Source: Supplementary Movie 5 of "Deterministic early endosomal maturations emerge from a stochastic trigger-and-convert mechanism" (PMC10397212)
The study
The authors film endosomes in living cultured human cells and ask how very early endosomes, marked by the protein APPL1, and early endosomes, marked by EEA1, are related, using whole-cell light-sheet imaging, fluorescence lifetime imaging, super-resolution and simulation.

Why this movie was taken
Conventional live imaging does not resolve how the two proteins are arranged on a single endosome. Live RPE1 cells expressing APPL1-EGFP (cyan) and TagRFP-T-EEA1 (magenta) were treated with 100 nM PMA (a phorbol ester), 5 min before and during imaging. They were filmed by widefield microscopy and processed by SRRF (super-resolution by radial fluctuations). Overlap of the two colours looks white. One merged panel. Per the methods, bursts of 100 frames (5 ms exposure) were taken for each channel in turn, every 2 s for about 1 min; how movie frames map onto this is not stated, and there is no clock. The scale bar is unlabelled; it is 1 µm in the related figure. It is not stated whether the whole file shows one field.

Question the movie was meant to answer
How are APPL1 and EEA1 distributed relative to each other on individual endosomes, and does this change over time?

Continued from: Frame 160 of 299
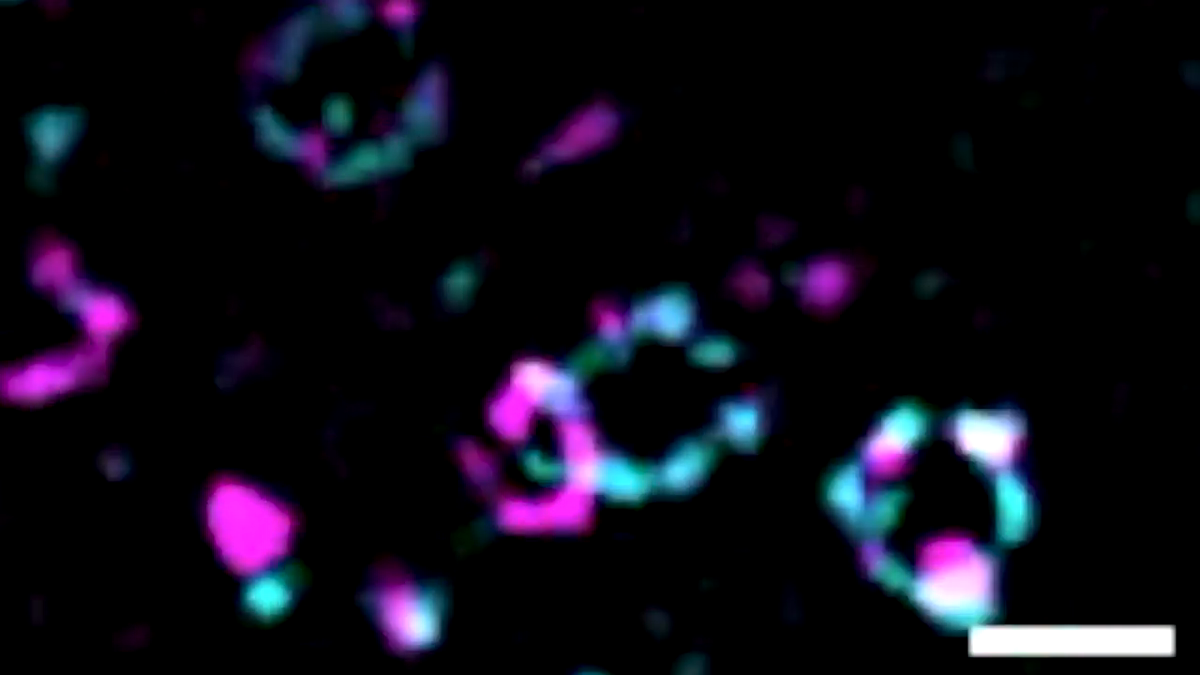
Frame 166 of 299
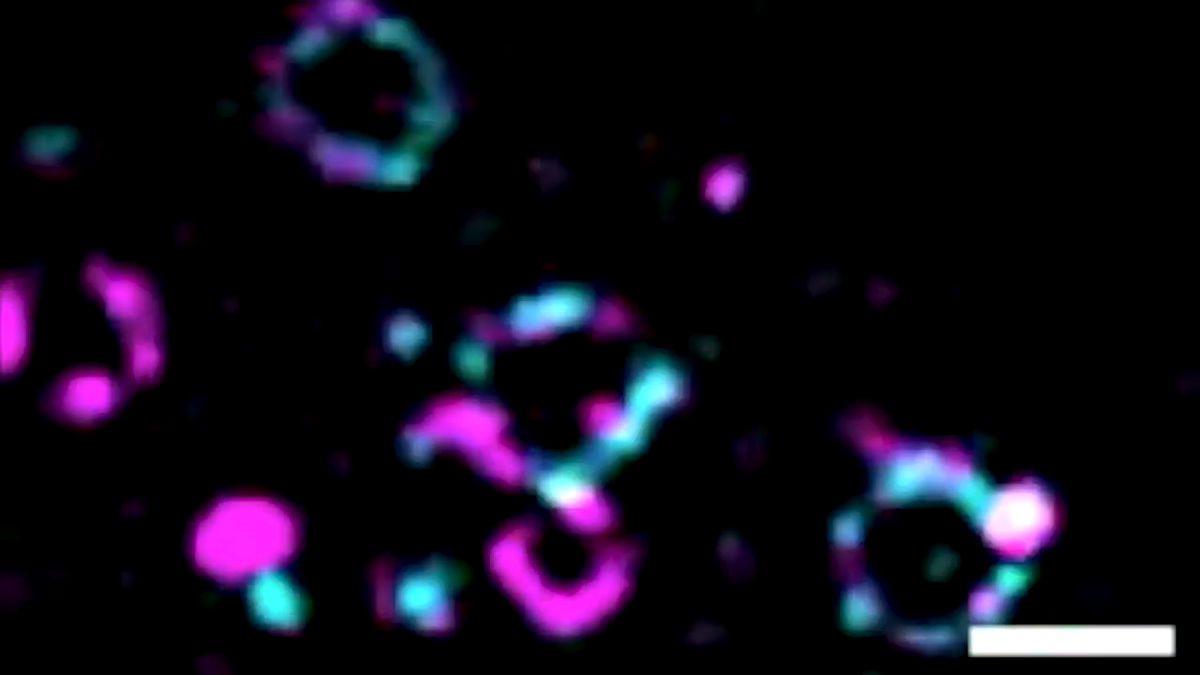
The EEA1-rich ring peels away from the large APPL1 ring while a piece of EEA1-bearing membrane stays on the APPL1 ring's side. Their flat shared face shrinks to a narrow, mixed APPL1/EEA1 contact. An EEA1 body beside it, first overlapping APPL1, then joins the contact by a neck and ends as an elongated EEA1 segment along the large ring's rim. A gap opens toward the EEA1-rich ring, which keeps its own lumen. The broad contact was therefore reversible, which argues against completed fusion of these two. The segment lies where the middle endosome was drawn in, so it is probably a remnant of that endosome, either merged or still only tethered; the rest of the large rim stays mainly APPL1.

The middle endosome has not re-formed a ring, which makes a passing tilt a less likely reason for its disappearance, although an endosome at the field edge does close and open without breaking up.

The far-side endosome's main EEA1 patch moves from the bottom to the outer side and ends bulging beyond the rim. The second focus shifts the same way but less, so rolling probably combines with independent patch movement.

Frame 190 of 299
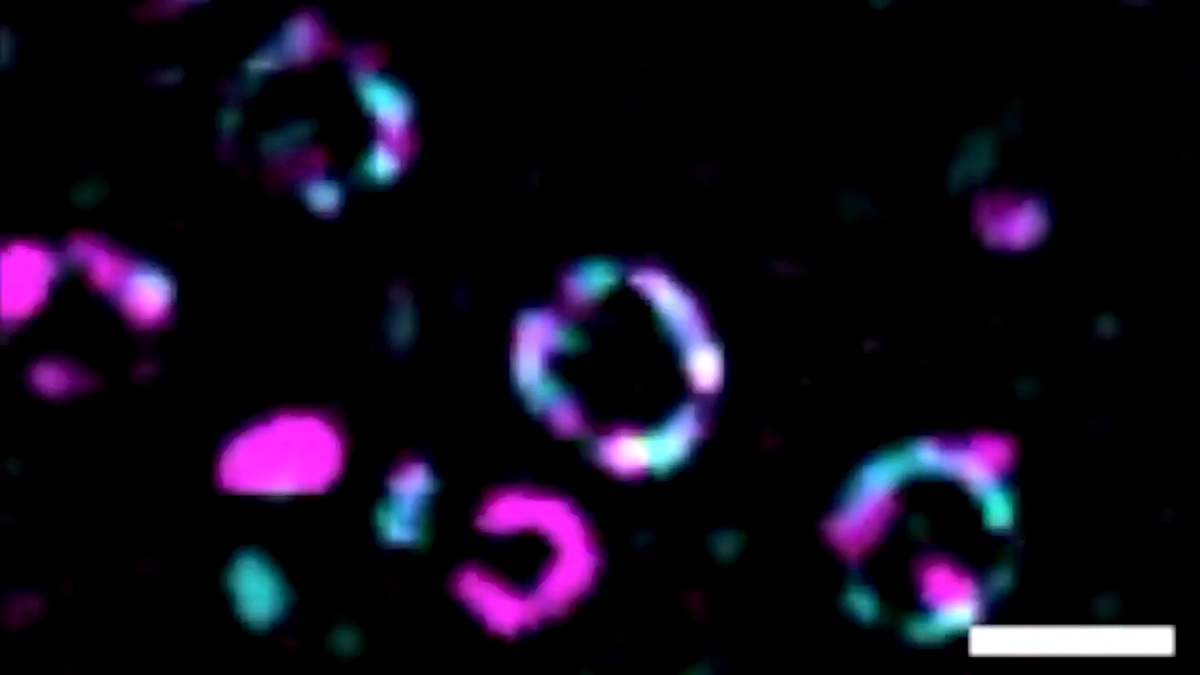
The large APPL1 ring comes out of another round of docking with more EEA1 than before it met these partners. It and the EEA1-rich ring meet across an APPL1/EEA1 overlap, stay joined at the APPL1 ring's lower corner with two distinct lumens, and part with a clear gap, so the docking was again reversible. The EEA1 segment left on the large ring first stands out on a short stalk, then sits as a compact focus on the rim. After separation EEA1 still covers about 60% of the large rim, against roughly a third to 40% before the middle endosome was drawn in, and the ring is about 0.88 µm across instead of 0.80. Membrane gained from the middle endosome would explain both; recruitment from cytosol could explain the EEA1 alone. APPL1 has hardly receded and still covers about three-quarters of the rim, so EEA1 is being added to an APPL1 membrane rather than replacing it.

The far-side endosome holds its mixed EEA1 patch on the outer side, its rim briefly drawn toward it, then abruptly shows separate EEA1 foci around an APPL1 rim. The patch may have split, moved or detached.

The compact EEA1 vesicle loses contact with its APPL1 punctum, while the field-edge EEA1 endosome gains a persistent APPL1-overlapping spot, so APPL1 can also appear on EEA1-rich membrane.

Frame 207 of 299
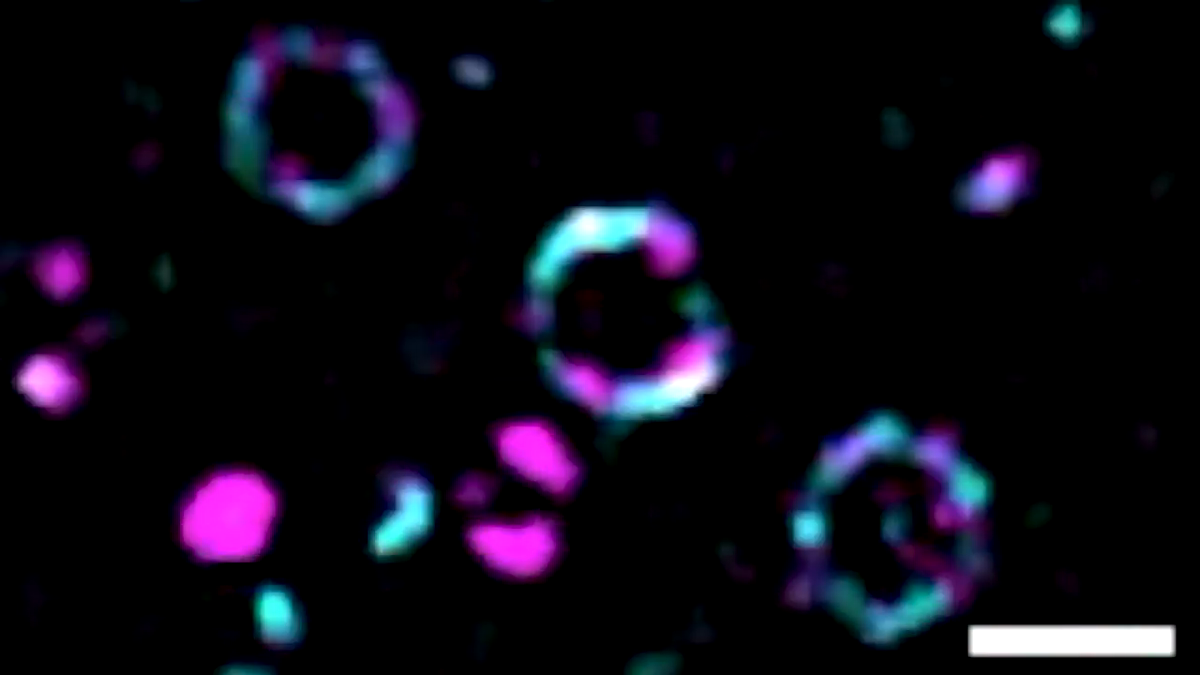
The large ring holds both coats in balance, neither sorting them cleanly nor converting. EEA1 and APPL1 each cover about 70% of its rim and overlap on nearly half of it, and their patches neither track nor avoid one another. The fine pattern changes from image to image, so the alternating foci and arcs seen at the end are weak evidence for stable small domains. One dense focus is the exception: it moves from the bottom of the rim to the side facing the far-side endosome and persists there, which favours an incorporated EEA1 domain, probably clustered through Rab5 and PI3P, though a tightly docked vesicle remains possible.

The far-side endosome loses its dense EEA1 patch. EEA1 concentrates over the interior and then at the side nearest the large ring, before ending as weak, scattered spots within an APPL1 rim. Dispersal, detachment or movement out of focus could explain this.

APPL1 puncta flank the compact EEA1 vesicle, then one overlaps it again, so the lost contact was temporary. An APPL1 vesicle likewise touches the EEA1-rich ring and leaves; that ring then appears as separate EEA1 pieces, without visible conversion, perhaps through tilt or fragmentation.

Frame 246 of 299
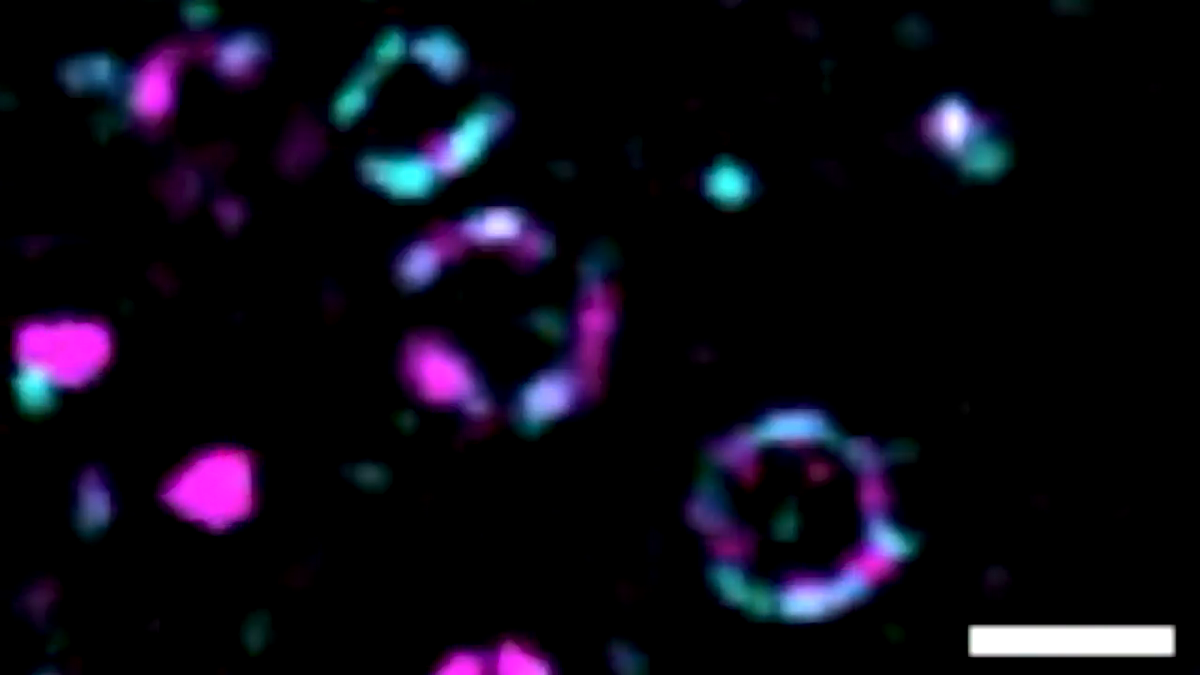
APPL1 now leaves two endosomes at different times while EEA1 stays, the clearest exchange so far. The upper-left ring starts with mainly APPL1 and scattered EEA1, then loses nearly all APPL1 partway through the interval, with no fall in its EEA1. The large ring follows later: its APPL1 roughly halves, giving a thinner, mixed rim and then EEA1 segments, again with EEA1 steady. Loss of one coat only fits APPL1 unbinding while Rab5 and PI3P retain EEA1, and is hard to explain by tilt or focus, although both outlines do break up. A small mixed vesicle hangs from the large ring by an EEA1-bearing neck; a dense EEA1 focus later occupies that side, so delivery is possible but no merger is seen.

An APPL1-rich ring entering from above keeps its strong coat beside these two, so bleaching cannot account for their loss.

The far-side endosome recovers EEA1 foci around a mixed rim, so the loss I noted was temporary, and it still holds most of its APPL1. The EEA1-rich ring re-forms a closed outline against the large ring, then leaves with its coat unchanged; its pieces were therefore not lasting fragmentation.

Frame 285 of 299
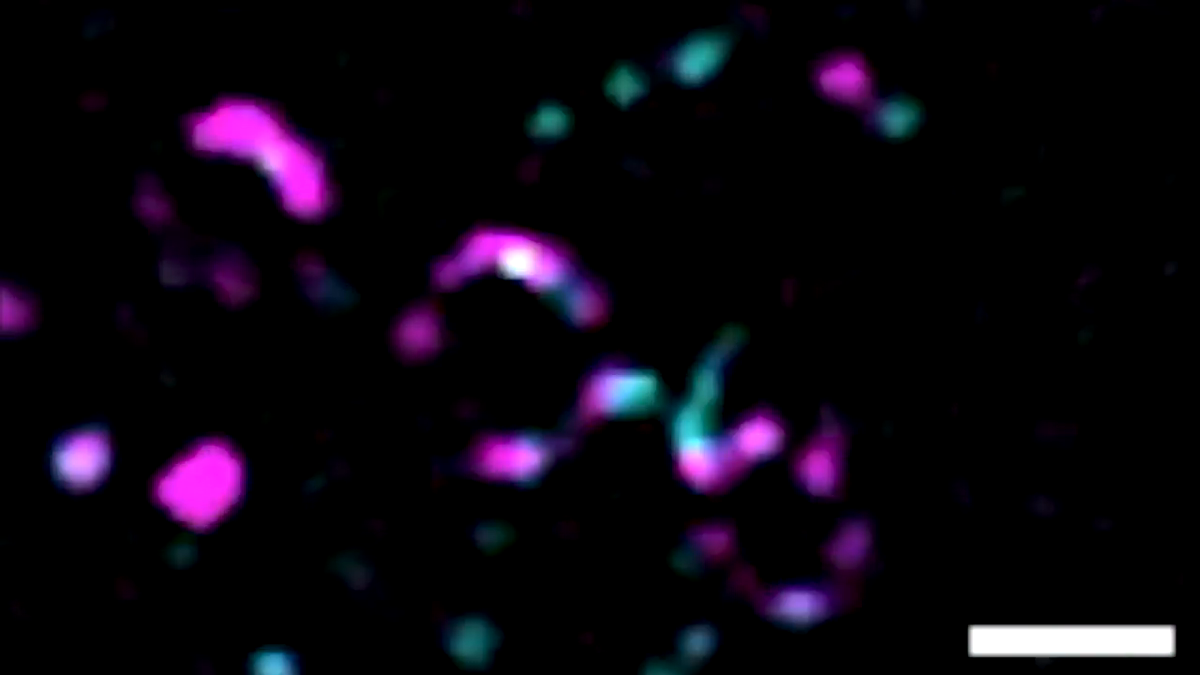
The large endosome completes its switch by losing APPL1. Its mixed rim becomes an almost purely EEA1 ring while EEA1 itself holds level, so APPL1 unbinding, rather than fresh EEA1 arrival, drives this last step. The upper-left ring likewise closes with EEA1 and almost no APPL1.

The APPL1-rich ring, about 0.6 µm across, then docks on this converted endosome. EEA1 gathers into a dense plate at their contact, as expected of tethers concentrating there, and the APPL1 ring opens. Its lumen disappears, an APPL1 arc lies in the large endosome's outline, and that outline widens at once from about 0.92 to 1.0 µm. Soon only a bright APPL1/EEA1 spot with adjoining APPL1 remains within an EEA1 arc. This is the best case for fusion so far. The opening itself is not resolved, and the widening is about half of what adding the whole ring's membrane to a sphere would give.

The far-side endosome also loses much of its APPL1 but keeps patches. A separate small vesicle with an EEA1 core and APPL1 cap travels in and docks on its rim. It is then seen as an EEA1-tipped APPL1 strand beside an opening in the ring, so the strand is probably this docked vesicle drawn out, not a tubule growing from the endosome.

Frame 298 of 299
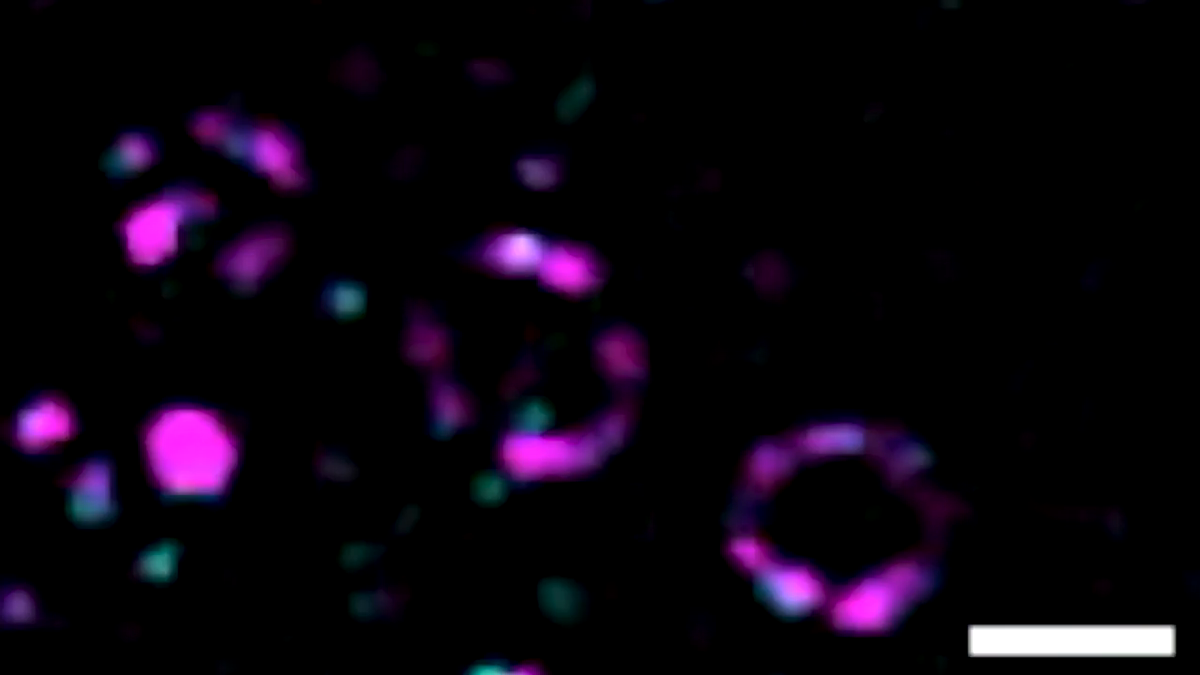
The far-side endosome has now followed the large one, mainly because APPL1 has left it. It seals the gap in its rim and ends as a closed ring with EEA1 along most of its length and APPL1 left as short segments, whereas at the start APPL1 held most of the rim. Its EEA1 signal has risen little, so APPL1 release again accounts for most of the switch. The docked vesicle's APPL1 strand shortens to a mixed patch on the rim and is soon gone; it may have been absorbed or have detached. Later mixed foci sit at changing positions, so the remaining APPL1 is still mobile and the exchange is incomplete. APPL1 is now dim throughout the field, so the last part of this loss could be bleaching.

The large endosome keeps its EEA1-dominated rim and its larger size, about 1 µm, as its outline opens and closes. The APPL1/EEA1 spot left after docking fades and no APPL1 ring reappears, which fits fusion followed by APPL1 loss but does not prove it. An APPL1 punctum approaches the opposite side and stays there, overlapping EEA1, without restoring an APPL1 coat.

Overall, the two proteins share individual endosomes as uneven, shifting domains, and APPL1 departs at different times on different endosomes while EEA1 stays. Rab5 and PI3P clustering probably underlies this, though neither is labelled here.

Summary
Early endosomes carry APPL1 and EEA1 on one limiting membrane. From other work, both bind Rab5, and EEA1 also needs PI3P and tethers membranes. The file shows one continuous field. There is no clock, so I give frame numbers: every third frame is a repeat, leaving 199 distinct images, far more than one every 2 s for a minute allows, so elapsed time is unknown. At frame 1 the population was mixed. Two APPL1 endosomes apparently became one larger APPL1 ring by frame 18. The middle ring became EEA1-rich by about 54 and had lost its APPL1 by 88. Until about 130 both large rings stayed APPL1-rich while vesicles docked and let go. The middle ring was drawn out beside the large one at 141–157, after which the large ring was wider and carried more EEA1. APPL1 then left the upper-left ring (about 211–228), the large ring (about 226–256) and the far-side ring (about 241–285). An APPL1 ring docked on the large ring and vanished into it at 273–283.

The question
APPL1 and EEA1 share single endosomes, unevenly. On the large ring at frames 166–210 each covers 60–77% of the rim, they overlap on nearly half, and their patches neither track nor avoid one another. Dense EEA1 patches, such as those on the far-side ring at 61–90, persist over several images; the finer foci do not, so SRRF noise may contribute to them. The channels were imaged in turn, but ring centres agree to about 0.04 µm, so motion explains little of the offset.
The arrangement changes with time, in two steps on the large ring. EEA1 coverage rises from about a third of the rim (46–90) to 60% (166 on) while APPL1 stays; then APPL1 falls more than sixfold while EEA1 holds. The far-side and upper-left rings already carry EEA1 and mainly lose APPL1. The different timings, and an APPL1 ring that stays bright beside converted ones (246–277), argue against bleaching as the main cause, though all APPL1 is dim after about 285. The movie does not show what drives the change.

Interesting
Both large endosomes grow: the large ring from 0.66 to 1.0 µm and the far-side ring from about 0.66 to 0.9 µm across, if the bar is 1 µm. Spherical growth would roughly double the membrane. The large ring widens when the middle ring disappears beside it and again when the APPL1 ring vanishes (280), which points to fusion. I am fairly sure of the growth, less of the cause, since flattening or focus could mimic it. Fast volumetric imaging with a membrane dye and a lumenal content-mixing assay would test this.

Docking often ends in release: the far-side EEA1 vesicle leaves and returns (55–61), and the EEA1-rich ring repeatedly docks on the large ring and parts intact (118–190). Fusion may be limited after tethering. I am fairly sure of contact and release, less of true tethering. Acute EEA1 depletion or SNARE inhibition, with contact lifetimes measured, would separate these steps.

EEA1 is in place before APPL1 goes, and the loss can be abrupt: the upper-left ring sheds nearly all its APPL1 within about a dozen distinct images. APPL1 release may be a switch, perhaps once PI3P and EEA1 pass a threshold; this is a guess from a few endosomes. A PI3P probe, Vps34 inhibition and FRAP of both proteins could test it.

